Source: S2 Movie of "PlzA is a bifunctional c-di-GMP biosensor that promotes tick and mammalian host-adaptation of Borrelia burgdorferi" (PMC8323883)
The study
The authors use Borrelia burgdorferi (Lyme disease spirochete) mutants to ask what the second messenger c-di-GMP and PlzA do in culture, in feeding ticks and in mice.

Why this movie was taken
It is part of a comparison of swimming in wild-type, Δrrp1, ΔplzA and cDGC (Δrrp1 with an added, constitutively active c-di-GMP-making enzyme) bacteria, one strain per movie. This one shows Δrrp1, which lacks Rrp1, the response regulator that makes c-di-GMP (strain B31 5A18 NP1 background according to the methods). Live cells at mid-logarithmic growth are in liquid BSK-II medium. Label-free darkfield microscopy: bacteria appear bright on a dark background; there is no fluorescent marker. Single panel, ×100 objective, total magnification ×1000. The methods say 10 s was recorded per field; the file has 298 frames, and the exact frame interval is not stated. No clock or scale bar is visible in the first and last frames.

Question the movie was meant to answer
How do spirochetes without Rrp1 move in liquid medium, in swimming, cell shape changes and changes of direction, for comparison with the other strains?

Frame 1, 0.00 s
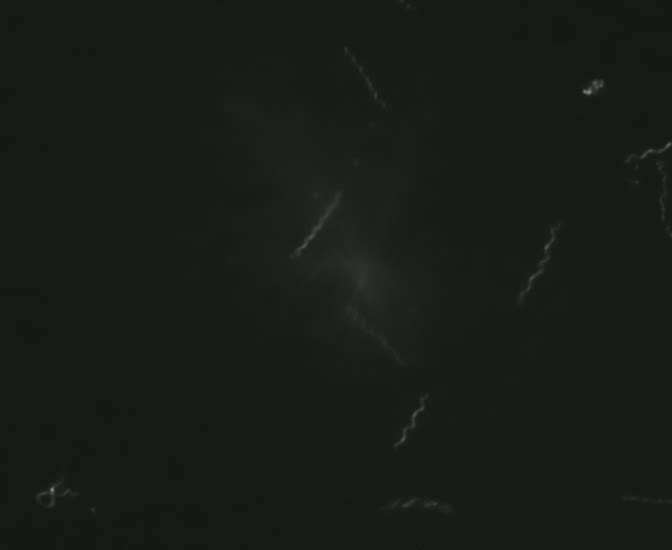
These spirochetes swim by bending and rotating their own bodies. In *B. burgdorferi*, bundles of periplasmic flagella are anchored near both poles and wrap around the cell cylinder beneath the outer membrane. Other work shows that they also act as a skeleton, giving the cell its flat-wave shape. When the motors at the two ends turn in opposite senses, as viewed along each filament from outside the cell, waves travel along the body and drive a run. When both turn in the same sense the cell flexes without net travel, and switching both ends reverses it.

Rrp1, activated by the sensor kinase Hk1, makes c-di-GMP, which PlzA binds. This mutant lacks that synthesis, so the movie asks whether the motors still run, and whether they switch and coordinate normally.

At this instant most Δrrp1 cells are extended and several carry a regular wave along their length, so the flagellar skeleton is evidently assembled without Rrp1. The straighter-looking cells are probably waves seen nearer edge-on. One cell is looped on itself and another object is compact, perhaps a tightly bent or coiled cell or a small clump. A single frame cannot show whether the loop is an active flex or whether any cell is swimming.

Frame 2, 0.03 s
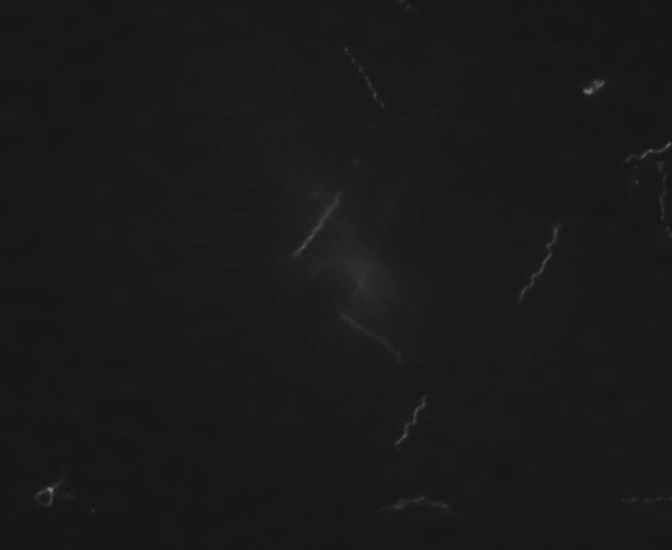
The motors are evidently turning in at least one Δrrp1 cell, because a bending wave shifts along its body within a single frame step. In the longer wavy cell right of the central haze, the bends change place by a fraction of a wavelength while both ends stay put. Such an orderly shift is hard to attribute to drift or Brownian motion, so rotating periplasmic flagella are the likely driver. The extended cell beside the haze shows no comparable change; its slightly smoother outline is no more than a difference in frame quality, so nothing yet says its motors turn.

The looped cell also reshapes: its ring deforms and the arm beside it fades. That favours an active flex over a fixed bend, although the arm may simply be leaving the focal plane.

No cell clearly travels, but in other work *B. burgdorferi* swims only a few micrometres per second, so a run would add very little displacement in about 0.03 s. Whether these cells are running or flexing in place remains open.

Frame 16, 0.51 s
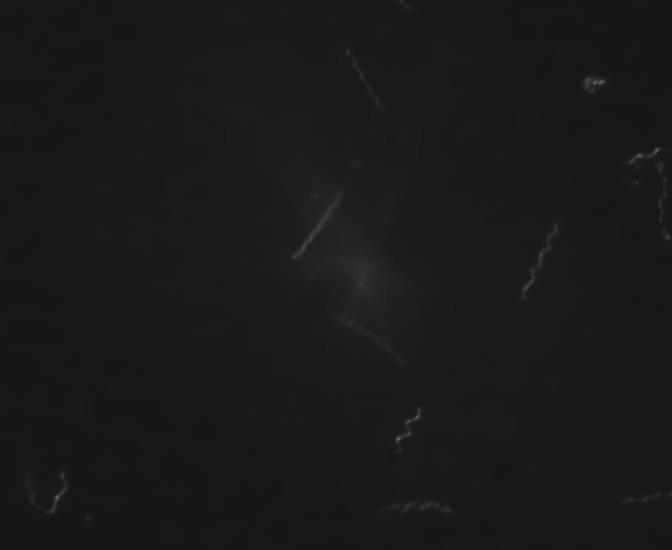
The looped Δrrp1 cell is unfolding: over about half a second its ring stretches, parts, and becomes a wide V with a sharp bend between two arms, one of them dimmer and probably out of focus. Large, rapid reshaping without a sustained run fits a flex, in which the two end motors work against each other instead of sending one wave along the body. The loop was therefore a passing posture, not a fixed deformity. The opening may combine motor torque with elastic recoil of the cell body and flagella.

The short wavy cell below the haze first passes a wave toward the end farther from the bottom cell, at roughly 5 per second, then stalls it near 0.35 s. Its bends deepen and hold, and that far end draws in. The cell has therefore switched from wave-making to a flex, which looks like a balance of opposed torques more than continued rotation. The long cell right of the haze keeps sending its wave toward its upper end. The compact object also rearranges, which suits a coiled live cell but does not exclude a tumbling clump.

No clear run or reversal has appeared, but half a second is too short to say these cells cannot run.

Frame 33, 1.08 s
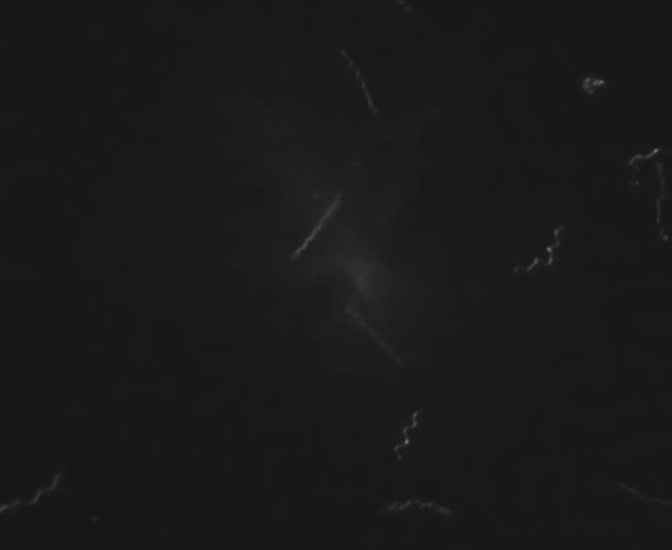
Another Δrrp1 cell now goes from a regular wave to a flex, so these cells can still change motor state without Rrp1. The long wavy cell to the right of the haze stays extended until about 0.7 s. Its bends then deepen, and by 1.08 s one half has swung out sideways from a mid-body kink while the other end barely moves. Probably the motors at one pole changed rotation, so the two flagellar bundles stopped driving a common wave, though the frames cannot show motor direction.

The once-looped cell completes its recovery, its V widening into an extended, wavy body; its free end stays near its old place, so this is unfolding, not a run. The faint cell below the haze bends and straightens repeatedly. The short wavy cell stays in its flex, tightening and then lengthening while its bends hardly advance.

The compact object hardly changes, which weakens my earlier suggestion of an active coiled cell. Still no clear translation.

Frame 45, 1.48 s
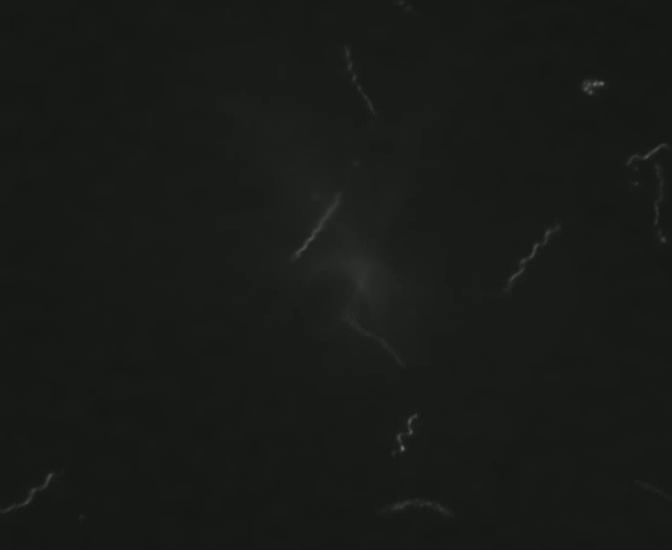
The long wavy Δrrp1 cell to the right of the haze leaves its flex and rebuilds one regular wave along its whole body, so the kink was transient, like the earlier loop. Its displaced half swings back and the mid-body kink opens by about 1.3 s. The wave then runs toward the upper end, as it did before the flex, at roughly 6 per second. The two flagellar bundles are therefore probably working together again, yet neither end travels, which raises the possibility that the cell is attached.

The recovered lower-left cell also passes a wave, toward its inner end at about 3–4 per second. The faint cell below the haze alternates between bowed and straighter shapes, so its motors probably turn too. The short wavy cell instead keeps its deep bends almost stationary, still flexed.

The dim cell at the lower right edge fades as its visible end recedes. That could be swimming or a tilt out of focus; too little of it is visible to decide.

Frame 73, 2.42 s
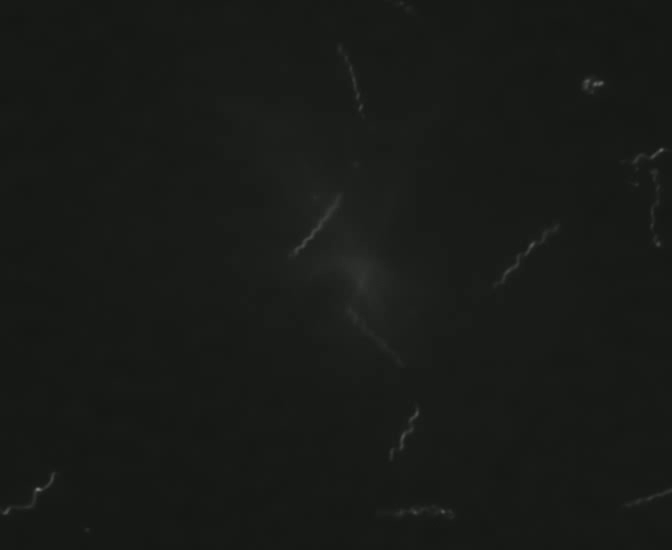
The short wavy Δrrp1 cell leaves its flex with its wave reversed, so its motors can switch direction without Rrp1. Its deep bends let go near 1.65 s and it lengthens, and a wave then runs toward the end nearer the bottom cell at about 5 per second, opposite to its direction before the flex. This is the wave order expected of a run, flex and reversal, although the cell has hardly moved so far.

The long cell right of the haze sends one even wave toward its upper end throughout, at roughly 6–8 per second. One end holds its place while the other shifts only slightly. Since the wave is single and coordinated, an end stuck to the glass explains the missing run better than poor coordination. The bottom cell straightens from a bow by about 1.95 s. The lower-left cell's inward wave slows until, at the end, a single mid-body bend sharpens, perhaps the start of a flex.

The cell at the lower right edge passes through a hooked posture and reappears sharper at a new angle. If it is the same cell, its earlier fading was more likely bending or tilting than swimming away.

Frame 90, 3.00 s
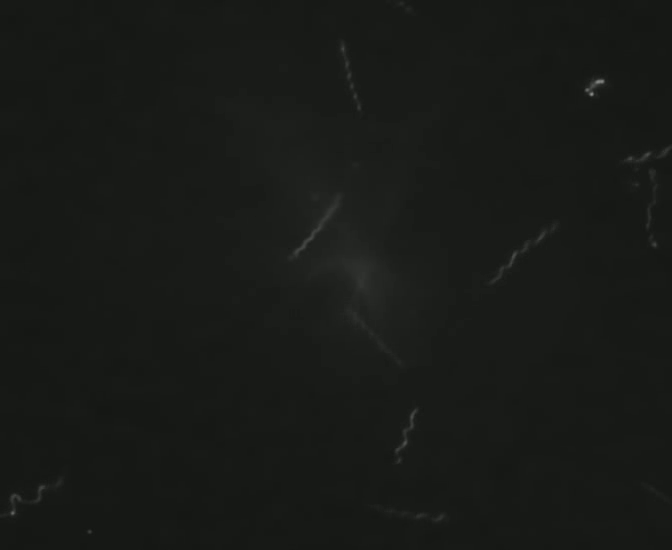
The lower-left Δrrp1 cell goes on to a fuller flex, confirming the start suspected earlier. Its single mid-body bend holds until about 2.7 s, then gives way to several deep, uneven bends by 3.00 s. Such a waveform probably arises when the two flagellar bundles drive the body in conflict, though motor direction cannot be seen.

Other cells change state too. The cell at the right margin that meets a near-perpendicular neighbour had held its bends still; they begin to move near 2.4 s and flicker rapidly by 2.65 s, so paused motors can restart. The bottom cell bows the other way near 2.7–2.85 s and straightens, and a wave then runs along it. The short wavy cell continues its reversed wave. The cell at the lower right edge swings its visible end through a wide angle while dimming, so it is pivoting or flexing partly out of focus.

The long cell right of the haze keeps its wave running, yet its upper end stays put, which further favours attachment.

The compact object abruptly becomes a short arc between 2.90 and 3.00 s, which partly revives the coiled-cell reading; a turning clump could look similar.

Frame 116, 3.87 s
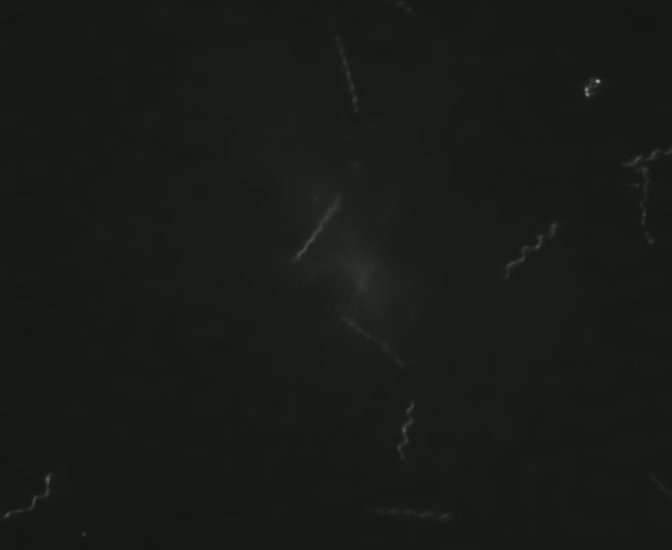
The long Δrrp1 cell right of the haze flexes and comes out with its wave reversed, the second cell here to do so. Its wave slows to a stop near 3.0 s, its bends deepen, and its lower end is drawn toward the upper end, leaving it shortest near 3.57 s. From about 3.55 s the wave runs again, now toward the lower, free end instead of the upper one, and by 3.87 s the cell has lengthened. The upper end holds its place throughout, so the motors reverse but the cell does not travel, as expected if that end is tethered.

The short wavy cell keeps its wave running toward the bottom cell until about 3.6 s while both ends creep slightly the other way, by less than a tenth of its length. That is the direction the wave should push it. The wave then stalls and the cell begins to tighten.

The lower-left cell keeps its deep, uneven bends until about 3.74 s, then opens them abruptly into a simpler, stepped shape as its upper end shifts. Such speed suggests a motor-state change releasing strained flagella and cell wall. The compact object's arc is gone by 3.30 s, so that episode does not settle whether it is a coiled cell or a turning clump.

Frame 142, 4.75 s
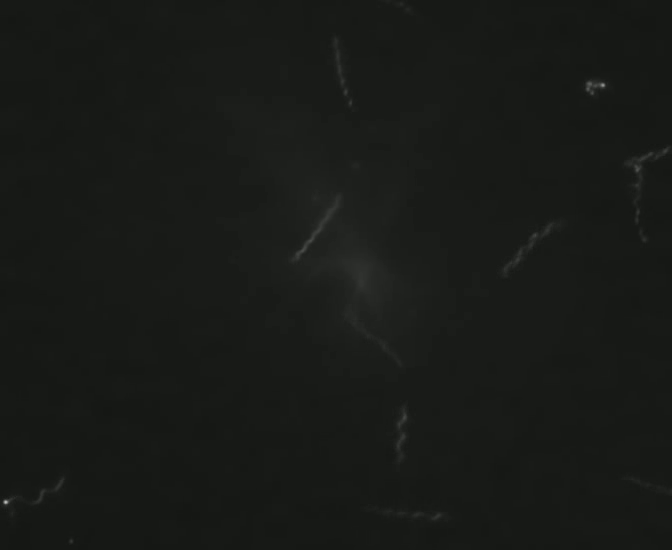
The short wavy Δrrp1 cell flexes and then switches its wave direction again, so repeated motor switching does not need Rrp1. It tightens by 4.31 s with its deep bends almost stationary. From about 4.5 s the bends start to slide toward the end farther from the bottom cell, speeding up smoothly to roughly 6 per second by 4.75 s as the cell lengthens. That is opposite to its wave before this flex, and should push it toward the bottom cell.

The long cell right of the haze also changes length, but it carries a coordinated wave toward its free end at about 5–7 per second, so its lack of travel is more likely a tether than failed wave-making.

The lower-left cell keeps its stepped shape until about 4.44 s, then rapidly redistributes it into several smaller bends. Its bright left tip may be curled or seen end-on. This fits another change in how the two flagellar bundles load the body.

The cell at the lower right edge swings to a shallower angle between 4.01 and 4.18 s, then largely holds, again favouring a pivot or flex over swimming. The extended cell beside the haze barely moves and its bends stay still while a free speck drifts, so it may be attached with idle motors.

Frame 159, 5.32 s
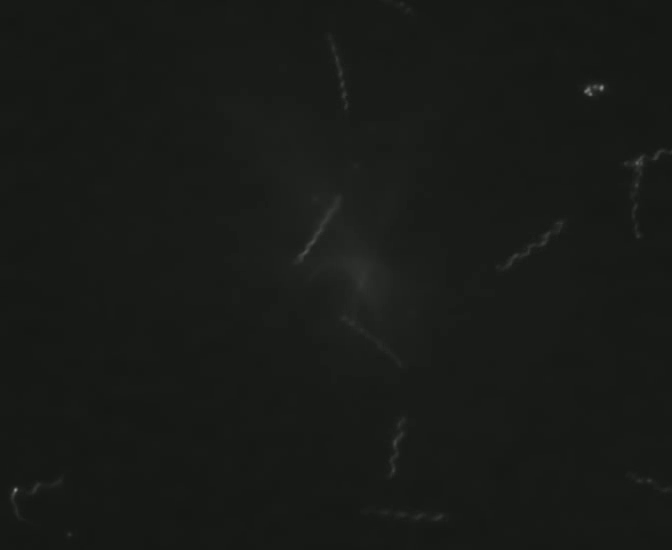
The short wavy Δrrp1 cell begins to travel, and its wave shows that it is swimming. From about 4.85 s both ends move the same way along its axis, toward the bottom cell, by roughly a fifth of its length, while its length hardly changes. A single wave runs the opposite way along the body at about 5–8 per second, from the leading to the trailing end, which is how a spirochete pushes itself forward. Neighbours do not share the shift, so drift alone is a poor explanation.

The lower-left cell goes deeper into its flex, with its two halves in different shapes. The half toward the interior keeps its uneven wave and its far end barely moves, while the other half emerges between 5.05 and 5.12 s as a smooth arm hooked sharply at a bright bend. That split fits flagellar bundles loading the two halves differently. The bright point I called its left tip was more likely this bend, with the rest of the cell out of focus or out of view.

The long cell right of the haze looks almost straight at 4.95 s and clearly wavy by 5.05 s, as expected if its flat wave rotates, yet it makes no run. The faint cell keeps bowing and straightening.

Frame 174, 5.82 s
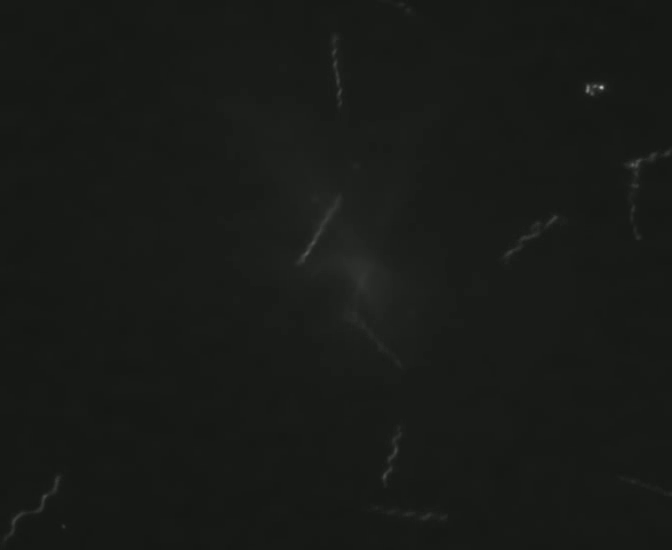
The lower-left Δrrp1 cell ends its flex and rebuilds a single wave along its whole body, so even this deep, lopsided bend was reversible without Rrp1. The hook holds until about 5.49 s, then opens within roughly a quarter of a second; by 5.82 s the cell is extended with regular bends. Its inner end stays nearly in place while the other arm swings outward, so this is unfolding, not a run. A motor change that lets the two flagellar bundles share one wave again is a likely cause, with elastic recoil probably helping.

The short wavy cell keeps its rearward wave and shifts along its axis again, by roughly an eighth of its length. A free speck drifts the opposite way along that axis and the bottom cell shows no matching shift, which strengthens the case for slow swimming.

The top cell's wave stops near 5.55 s. Until then it had passed bends toward its lower end while its upper end crept the other way by about a fifth of a body length since 1.3 s, so it was probably swimming very slowly and now pauses. The long cell right of the haze shortens around a tight mid-body bend, still without a run.

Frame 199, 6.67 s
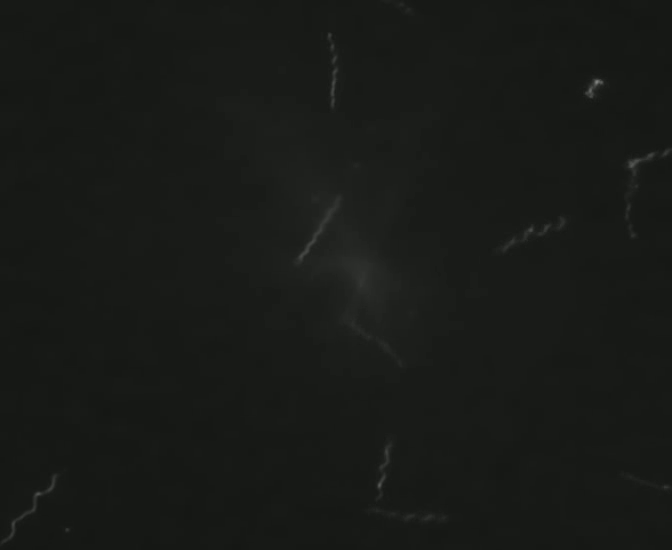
The short wavy Δrrp1 cell now gives the best evidence for swimming: both ends advance steadily along its axis by about a quarter of its length, toward the bottom cell, while its length hardly changes. The bottom cell stays put and the nearby-bottom speck moves much less, so shared flow explains this poorly. Probably its two flagellar bundles are sustaining one propulsive wave. If the cell is around 10 µm long, which cannot be checked without a scale bar, this is a few micrometres per second, near published *B. burgdorferi* speeds. So Rrp1 is probably not strictly required for a slow run.

The long cell right of the haze opens its tight mid-body bend through a bowed shape at 6.09 s and carries a regular wave again by 6.26 s. Its ends then only waver around their places, so wave-making alone still yields no run there.

The lower-left cell relapses into a kinked flex around 6.1–6.4 s and re-extends by 6.67 s.

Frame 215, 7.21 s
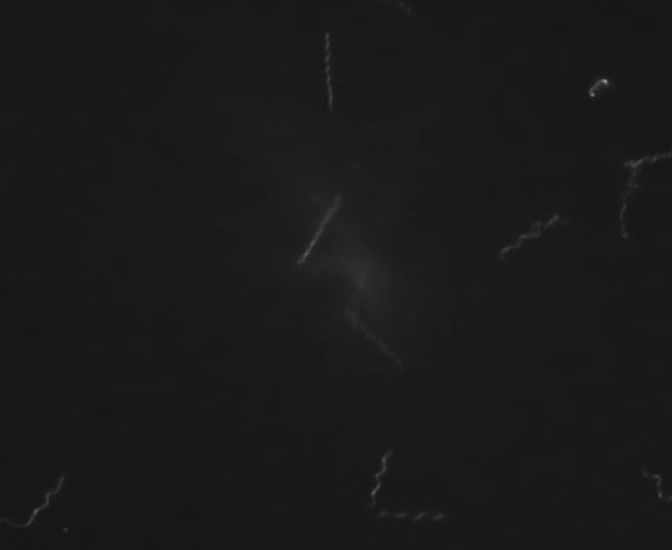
Two Δrrp1 cells go into new flexes, so flagellar motors keep changing state without Rrp1. The lower-left cell loses its regular wave within about 0.2 s and ends with a sharp elbow, its inner arm still wavy and its outer arm swung aside. The cell at the lower right edge brightens and kinks from about 7.04 s, its visible end drawing back into a stepped shape. Probably the bundles from opposite poles again drive the body in conflict, though tilting into focus adds to the second change. The bottom cell pauses without a visible flex: the wave it has been passing at about 6–7 per second stops near 7.05 s and its bends stand still.

The compact object now resolves into a thin, continuous loop at 6.94–7.04 s, then a short arc at 7.21 s. One coiled spirochete seen at different angles explains this better than a clump; turning and active bending remain hard to separate.

The short wavy cell advances another tenth or so of its length toward the bottom cell, its wave direction unchanged. The long cell right of the haze keeps remodelling its wave without a run.

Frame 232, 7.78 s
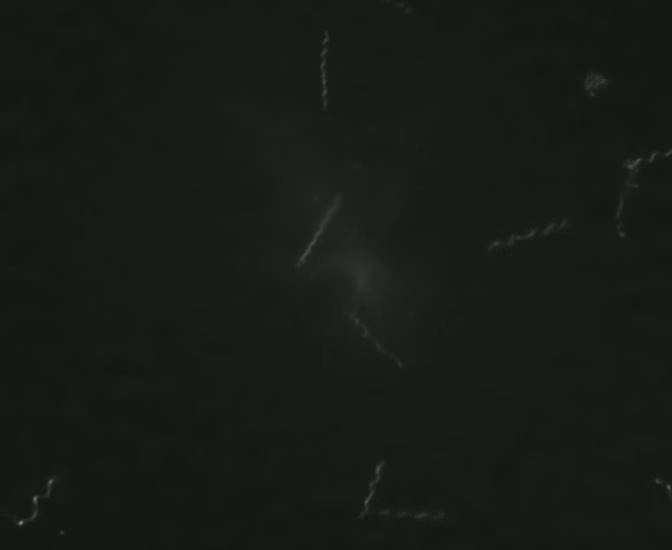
The short wavy Δrrp1 cell keeps swimming the same way. Both ends advance along its axis by about another fifth of its length, until its leading end passes just beside the bottom cell, which stays put. Since about 4.85 s it has covered nearly a body length with one wave running rearward at roughly 6–8 per second, so its motors sustain a directional wave without Rrp1, at least in this cell.

The bottom cell's bends stand still until about 7.45 s, then its wave resumes in the same direction. A stop and restart without a reversal suggests paused motors or a passing torque balance; contact with the arriving neighbour is a possible trigger.

The long cell right of the haze bows around 7.4–7.5 s, then its lower end kicks outward after 7.58 s as the body lengthens into an even wave. Its upper end hardly moves, so this is again extension, possibly from a tether.

The lower-left cell deepens its flex: its inner arm shortens into steep bends after about 7.5 s while its outer arm fades, probably out of focus. The edge cell hooks and pivots within a tenth of a second. The compact object's arc gives way by 7.31 s to a mottled disc, which fits a coiled spirochete turning face-on, but active bending is not excluded.

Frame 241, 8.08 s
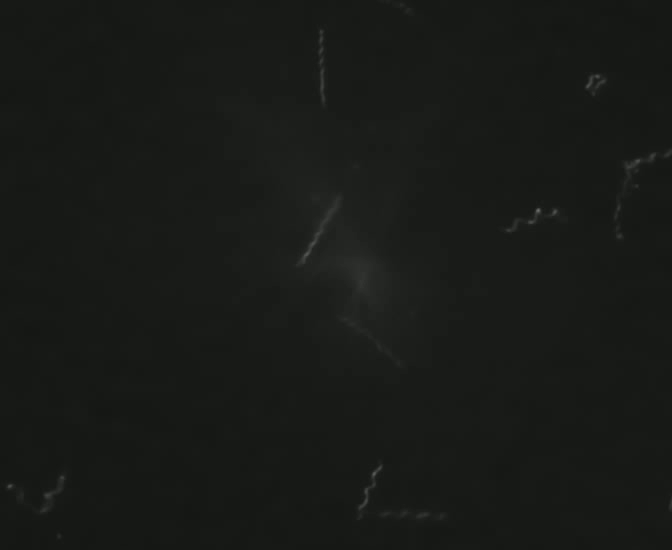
The long Δrrp1 cell right of the haze loses its even wave for another flex, so reaching an extended waveform again does not lead to a run. Its bends steepen between 7.81 and 7.95 s and it shortens by roughly a quarter. After a brief arch at 8.01 s it remains short and jagged. The lower end is again drawn inward while the upper end moves less, consistent with conflicting bundle torques and a possible tether.

The lower-left cell's missing outer arm reappears as a smooth curve from 7.95 s, leaving the cell U-shaped beside its kinked inner arm. This supports the arm having been out of focus.

The short wavy cell nearly stops advancing beside the bottom cell although its wave is still running, slowing only after about 7.95 s. Loss of travel before loss of the wave suggests that contact with the neighbour or glass hinders it first. The top cell, whose bends stood still from about 7.5 s, starts passing its wave again near 7.95 s in the same direction.

The compact object shows similar views about 0.2 s apart, between a mottled disc and brighter, narrower forms. Such repetition favours a coiled cell turned by its motors over random tumbling, though the series is short.

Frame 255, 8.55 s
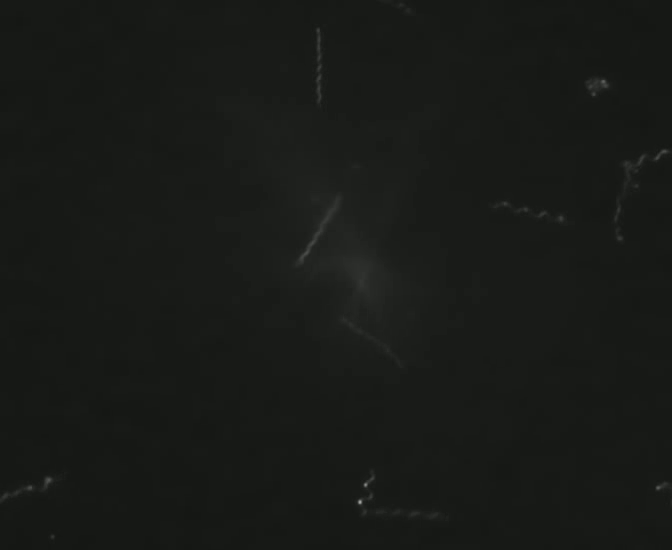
Two flexed Δrrp1 cells return to extended waves, again without a run. The lower-left cell keeps its deep V until about 8.38 s, then opens within roughly 0.2 s. Its outer arm swings out past the field edge while its inner end barely moves. That slow hold and quick release fits a motor change that stops the bundles opposing each other, with elastic recoil helping.

The long cell right of the haze arches at 8.25–8.32 s, then straightens and rebuilds its wave. Its formerly lower end sweeps past the level of the other end, which stays nearly fixed. The cell is reoriented by pivoting, which supports a tether at that end.

The short wavy cell stops advancing beside the bottom cell, and from about 8.38 s its trailing end draws in as its bends tighten. Its run therefore gives way to a stall and probable flex, not a reversal; contact or tilting may contribute.

The compact object stays mostly a mottled disc after 8.25 s, which weakens the regular 0.2 s turning I suggested.

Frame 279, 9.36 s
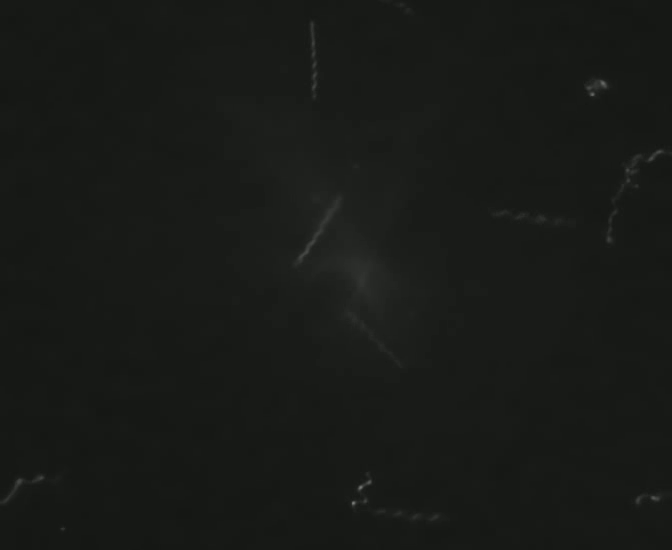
Two Δrrp1 cells re-enter flexes at the field margins, so extended waves and bent postures keep alternating without a sustained run. The lower-left cell is extended until 8.69 s, then by 8.82 s folds at a single broad elbow that it largely holds to the end. The fast onset and long hold fit an abrupt motor change after which the two bundles again oppose each other, though motor direction cannot be seen. The cell at the lower right edge pulls almost out of view, then from 8.96 s presents a hooked arm that flattens by 9.36 s and reaches farther in. Its off-field half prevents separating a short advance from unbending.

The right-margin cell beside its near-perpendicular neighbour stops too: its wave, running toward the field edge until about 8.65 s, stands still from 8.7 to about 9.3 s. The short wavy cell likewise holds its deep bends almost motionless beside the bottom cell and shifts only slightly sideways, so its run has not resumed. Contact may be holding it.

The long cell right of the haze regains a more even wave. From about 9.1 s one end swings back a little while the other moves less, again a pivot rather than swimming.

